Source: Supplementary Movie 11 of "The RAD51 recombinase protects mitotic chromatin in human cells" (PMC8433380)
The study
The authors ask what RAD51 does in human cells that enter mitosis with incompletely replicated DNA, and whether such DNA, or drugs added at mitotic entry, affect progress through mitosis.

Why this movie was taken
It is one of a set of live confocal movies comparing drug treatments. Human U2OS cells stably express mCherry-tagged histone H2B (chromatin, red) and GFP-tagged Lamin B1 (nuclear lamina, green). They were synchronised by double thymidine block, released into S phase with low-dose aphidicolin (0.4 µM, a DNA polymerase inhibitor causing mild replication stress), held at G2/M with the CDK1 inhibitor RO3306 for 12 h, then released into 2 µM AZ3146, an inhibitor of MPS1, a kinase central to the spindle assembly checkpoint. A companion movie shows AZ3146 without aphidicolin. Single panel, 10 frames, 5 min apart; printed clock from 0 to 45 min. Its zero point is not defined. Scale bar 5 µm.

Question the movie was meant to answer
How does a cell given both treatments progress through mitosis, and how long does it take?

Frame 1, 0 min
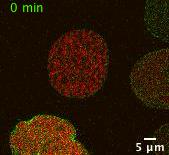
The central cell appears to be entering mitosis in prophase, with its chromosomes condensing inside a nucleus that still holds its shape. H2B is gathered into coarse clumps and short strands separated by chromatin-poor gaps, whereas the neighbouring nuclei have finer, more even chromatin, as expected of cells still in G2 or otherwise in interphase. Lamin B1 forms only a thin, weak rim around the condensing chromatin. The smooth oval outline suggests the envelope has not yet broken down, although the rim is too faint to prove the lamina is intact, and lamin expression clearly differs between cells.

Normally, once RO3306 is washed out, CDK1–cyclin B drives condensation and lamin phosphorylation, the lamina disassembles, and microtubules capture the kinetochores. MPS1 at unattached kinetochores keeps the checkpoint on, restraining APC/C until every chromosome is attached; securin and cyclin B are then destroyed and the sister chromatids separate.

Here aphidicolin has probably left some DNA under-replicated, which could keep sisters linked or delay mitosis, while AZ3146 should weaken the checkpoint that would provide that delay. The experiment asks which influence prevails. Because the clock's zero is undefined, 0 min cannot be taken as the moment of drug release or mitotic entry.

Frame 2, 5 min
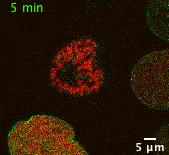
The cell has gone from prophase into prometaphase within five minutes. Its smooth nuclear outline has collapsed into an irregular, notched mass of chromosomes, and the faint Lamin B1 rim can no longer be traced, while neighbouring interphase nuclei keep theirs. Together these point to nuclear envelope breakdown, and they support the earlier reading of prophase. Most Lamin B1 signal still lies over and close around the chromosomes instead of filling the cytoplasm, so the envelope has probably only just torn, and CDK1-driven lamin phosphorylation has probably not yet finished releasing the lamina. H2B is now brighter and more clumped in a smaller area, so the chromosomes have compacted further and drawn inward.

The chromosomes form an uneven ring around a chromatin-poor space. In other human cells, early prometaphase chromosomes often encircle the growing spindle, so microtubules probably occupy this space, although they are unlabelled and a single optical section could exaggerate the gap.

No metaphase plate has formed, so many kinetochores probably still lack stable bipolar attachment. This is when MPS1 signalling normally delays anaphase; with AZ3146, that delay should be weakened. Aphidicolin pretreatment has not visibly prevented mitotic entry.

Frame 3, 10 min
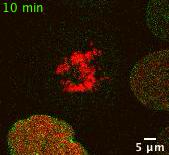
The cell is still in prometaphase, and its chromosomes are gathering closer together without yet forming a plate. H2B has drawn in from a ring about 24 µm across to a denser, broken ring of roughly 19 µm, with brighter, smoother blocks replacing the granular strands. Continued condensation and microtubule capture probably act together here. The chromatin-poor centre persists but is smaller and opens to one side, consistent with chromosomes arranged around a spindle that is unlabelled.

The lamina has now largely come apart: Lamin B1 has faded over the chromosomes and spread as a weak haze through the surrounding cytoplasm, which was dark five minutes ago. This confirms envelope breakdown and shows lamin release completing in this interval.

Gathering is uneven: small H2B-positive pieces lie off one end of the mass, and a thin strand, about 5 µm long, projects from its side. These are probably uncongressed chromosomes or protruding arms; a single section cannot show whether they are detached, and nothing marks them as under-replicated DNA. MPS1 also aids alignment and attachment correction in other human cells, so AZ3146 could contribute. No separated chromatid sets are visible, so anaphase is not evident despite the weakened checkpoint.

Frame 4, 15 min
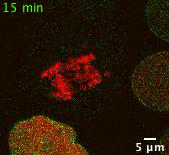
The chromosomes have divided into two groups without first lining up on a visible metaphase plate, so the cell has probably begun a disorderly anaphase. The H2B mass has lengthened from about 21 to 26 µm while keeping its width, and its densest chromatin falls into two groups of similar area with centres about 12 µm apart: a compact, bent one and a looser one, with weaker, patchy chromatin and gaps between them. Stretching along one axis is what spindle forces would produce once the sisters are released.

With MPS1 inhibited, APC/C may have triggered sister separation before alignment, leaving chromatids strewn between the groups. Unstable attachments or a tilting spindle could instead have dispersed prometaphase chromosomes; neither two clean, parallel chromatid sets nor spindle poles are visible, so separation is likely but unproven.

The thin side strand is no longer in view. One small H2B-positive piece lies beyond the looser group and a fainter one lies off its flank; both may be uncongressed chromosomes. Lamin B1 remains a diffuse cytoplasmic haze with no rim, so mitotic exit has not visibly reached lamina reassembly.

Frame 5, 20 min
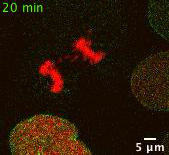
The cell is now clearly in anaphase: two compact H2B masses of similar size lie roughly parallel, their centres about 18 µm apart, with most chromatin cleared from between them. APC/C has therefore probably been activated and separase has released the sisters, letting the spindle pull them apart. The sets lie along nearly the same axis as the two groups seen five minutes ago, which were about 12 µm apart, so this interval mostly extended and tidied a separation already under way.

Weak, beaded H2B runs across the gap, suggesting a chromatin bridge or lagging fragments. Under-replicated DNA could keep sisters linked, but mis-attachment or unaligned chromosomes under MPS1 inhibition could leave the same trail. A separate small H2B piece lies about 2–3 µm off the outer flank of one set, apparently left outside it.

Anaphase probably began within about 15 min of envelope breakdown, and no frame showed a metaphase plate. This fits a weakened checkpoint overriding any delay from replication stress, though one cell cannot establish it. Lamin B1 is still diffuse in the cytoplasm and no stronger at the border of either mass.

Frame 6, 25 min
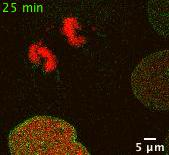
The cell has finished its main pull on the sister chromatid sets and is probably moving from late anaphase into telophase. Their centres are now about 16 µm apart, no farther than at 20 min, so most separation was completed in the preceding intervals. The small decrease could come from spindle relaxation or a tilt relative to the section. Both sets have shifted about 9–10 µm together while neighbouring nuclei have barely moved, so the dividing cell itself has probably moved or changed shape.

Each set has curved, its hollow facing away from its sister, as chromatin often wraps around a spindle pole in late anaphase.

The beaded H2B no longer spans the gap, but a faint streak remains near the inner side of one set. It may be the remnant of the trailing chromatin, released at one end or retracting; thin threads could still lie out of plane. An H2B speck on the poleward side of the same set may be the outlying piece seen at 20 min.

Lamin B1 is concentrating on the chromatin again, brighter there than at 20 min while the cytoplasmic haze weakens. Lamina rebuilding has therefore probably begun, although no clear rim has formed. Cytokinesis cannot be judged without a membrane marker.

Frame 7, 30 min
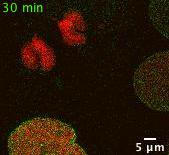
The cell is now in telophase, and its two chromatin sets have begun to decondense into daughter nuclei. Each set has swollen, by about 40% in area, while its H2B has become dimmer and grainier, as expected when the same histone spreads through a larger volume. Falling CDK1 activity and phosphatase action probably drive this. In other human cells, envelope resealing and nuclear import also help swell the nuclei, but neither is marked here. The sets' centres are about 18 µm apart, slightly farther than at 25 min, partly because the chromatin expanded poleward.

Lamin B1 keeps gathering on the chromatin: the total over the two sets is higher than at 25 min and the cytoplasmic haze is weaker. Its border signal is also rising, though by eye there are only speckles and no continuous rim.

One daughter remains deeply cleft, so it may become a lobed nucleus, and a short H2B point projects from its convex inner edge. Beside the other lie two faint specks, one on the poleward side and one close to its inner side, where the streak has shrunk to a point. No chromatin bridge is visible, so any residual sister linkage has not visibly stopped mitotic exit, about 25–30 min after envelope breakdown.

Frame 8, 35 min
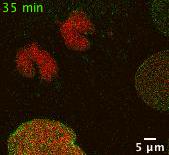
Both daughter nuclei keep expanding as the cell moves through telophase. One chromatin set has grown from about 14 to 17 µm across and the other from about 14 to 16 µm along its length, while H2B has become dimmer and grainier. This extends the decondensation seen at 30 min. The sets' centres are now about 21 µm apart, so the daughters are still moving apart, perhaps through late spindle elongation or cell spreading.

Each nucleus keeps a deep notch on the side away from its sister, probably where chromatin wrapped around the spindle pole. The persistence of these notches while the nuclei swell makes lobed daughters more likely.

Lamin B1 now appears to be rebuilding at the nuclear border. Averaged around each daughter, it is stronger at the edge than inside and about as strong there as in the prophase nucleus. No continuous rim can be followed by eye, because this cell's reporter is weak even with an intact nucleus.

A faint H2B speck lies about 7 µm beyond the poleward side of one daughter, and a second sits against the inner side of the same nucleus. Either could be a stray fragment, and one section cannot identify them. No bridge links the daughters in this plane.

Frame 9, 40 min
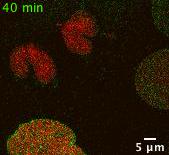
Both daughter nuclei are still decondensing and enlarging in late telophase, and their surfaces are becoming smoother. One has lengthened from about 17 to 18 µm across and the other from about 16 to 17.5 µm, with dimmer, more even H2B and fewer bumps along the outer edge. This would fit envelope membranes enclosing the chromatin as it expands, although no membrane is marked. Lamin B1 stays slightly stronger along the border than inside, and its total over the nuclei has barely changed since 35 min, so most of the visible return had already happened. By eye it still shows patches and no continuous rim.

The deep polar clefts have not closed, so both daughters are now likely to enter G1 lobed. Their centres have moved apart to about 23 µm, with no bridge in this plane.

The H2B speck beyond one daughter's pole has persisted and shifted slightly along with that daughter, which favours a real chromatin fragment over noise. The second body also remains beside that nucleus on its inner side. Either could become a micronucleus, but no lamin rim encloses them.

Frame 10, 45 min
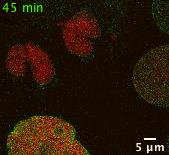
The daughter nuclei continue slow decondensation, nearing early G1: H2B dims slightly and each nucleus gains only about 3–6% in area. Their centres are about 24 µm apart, little farther than before, with no bridge in this plane. The polar clefts remain open, so both nuclei are still lobed.

The H2B speck beyond one pole has shifted outward, a little more than that daughter did. The second small H2B body, beside the same nucleus on its inner side since 30 min, is now clearer. Both may become micronuclei, from mis-segregated or under-replicated chromatin, although the second could be a nuclear bleb. Lamin B1 encloses neither. On the daughters it is still weak and patchy but remains stronger at the border, so lamina rebuilding can be bracketed only loosely.

Overall, the cell passed from envelope breakdown to anaphase in roughly 5–15 min, if the two groups at 15 min were separating sisters, and in no more than 20 min otherwise; its daughters were decondensing by 30 min. Replication stress therefore imposed no obvious long delay under AZ3146, consistent with a checkpoint-dependent delay being lost, though one cell cannot establish that.

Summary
CDK1 drives chromosome condensation and lamina disassembly, while MPS1 normally supports the checkpoint that delays anaphase until kinetochores attach. Here AZ3146 should weaken that brake, and aphidicolin may have left DNA under-replicated. The cell was in apparent prophase at 0 min, with clumped H2B inside a smooth nuclear outline, and had probably broken down its envelope by 5 min; Lamin B1 had spread into the cytoplasm by 10 min. Its chromosomes formed a broken ring with outlying pieces at 10 min and two loose groups about 12 µm apart at 15 min, probably disorderly early anaphase. Two clean chromatid sets were clear at 20 min, joined by weak chromatin that had shrunk to a streak beside one set at 25 min. Lamin B1 was back on the chromatin by 25 min. From 30 min the sets swelled and H2B dimmed as chromatin decondensed. By 45 min the cell had two deeply cleft daughter nuclei about 24 µm apart, with two small chromatin bodies near one of them. No metaphase plate was captured, and no continuous Lamin B1 rim was visible by eye, though its border signal had recovered to about the prophase level by 35 min.

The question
The movie answers this for one cell. The doubly treated cell completed chromosome segregation quickly but untidily: envelope breakdown fell between 0 and 5 min, anaphase probably began between 10 and 15 min (20 min at the latest), and decondensation was visible by 30 min. Breakdown to anaphase therefore took about 5–15 min, and breakdown to visible decondensation about 25–30 min. In the companion movies, the cell given AZ3146 without aphidicolin was similarly fast and untidy, with two groups by 15 min and a bridge at 20 min. The cell given aphidicolin alone made a plate and waited about 75–85 min, and the untreated-in-S-phase vehicle cell about 25–35 min. These single cells fit aphidicolin causing a delay that needs MPS1 and the checkpoint; many cells per treatment are needed to establish it. Lamin B1 return is bracketed to 20–25 min, but cytokinesis cannot be timed.

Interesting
First, an H2B speck lies on the poleward side of one daughter from 25 to 45 min and drifts outward with it; outlying pieces at 10, 15 and 20 min may be the same chromatin. That position suggests a chromosome left near a pole by poor congression more than a torn bridge. I am fairly confident it is chromatin, but unsure of its origin. Centromere labelling, z-stacks and longer imaging would test this and show whether it becomes a micronucleus.

Second, both daughters keep deep polar clefts while their chromatin expands. Clefts or lobes also appear in the vehicle and aphidicolin-alone cells, so they need not result from hasty exit. Chromatin bending around a persistent pole is a plausible cause: in other human cells, excess NuMA at the poles after Aurora A loss bends segregated chromosomes in this way [PMC12669695]. The shape is clear, the cause speculative. Tubulin, NuMA and envelope markers, compared across treatments, would help.

Third, the weak chromatin spanning the sets at 20 min was a short streak beside one set at 25 min, and a small body stayed on that side from 30 min. It may have been a sister linkage that released at one end, or lagging chromosomes that did not fully join. Confidence is low; faster z-stacks with centromere, PICH and FANCD2 markers could distinguish these.

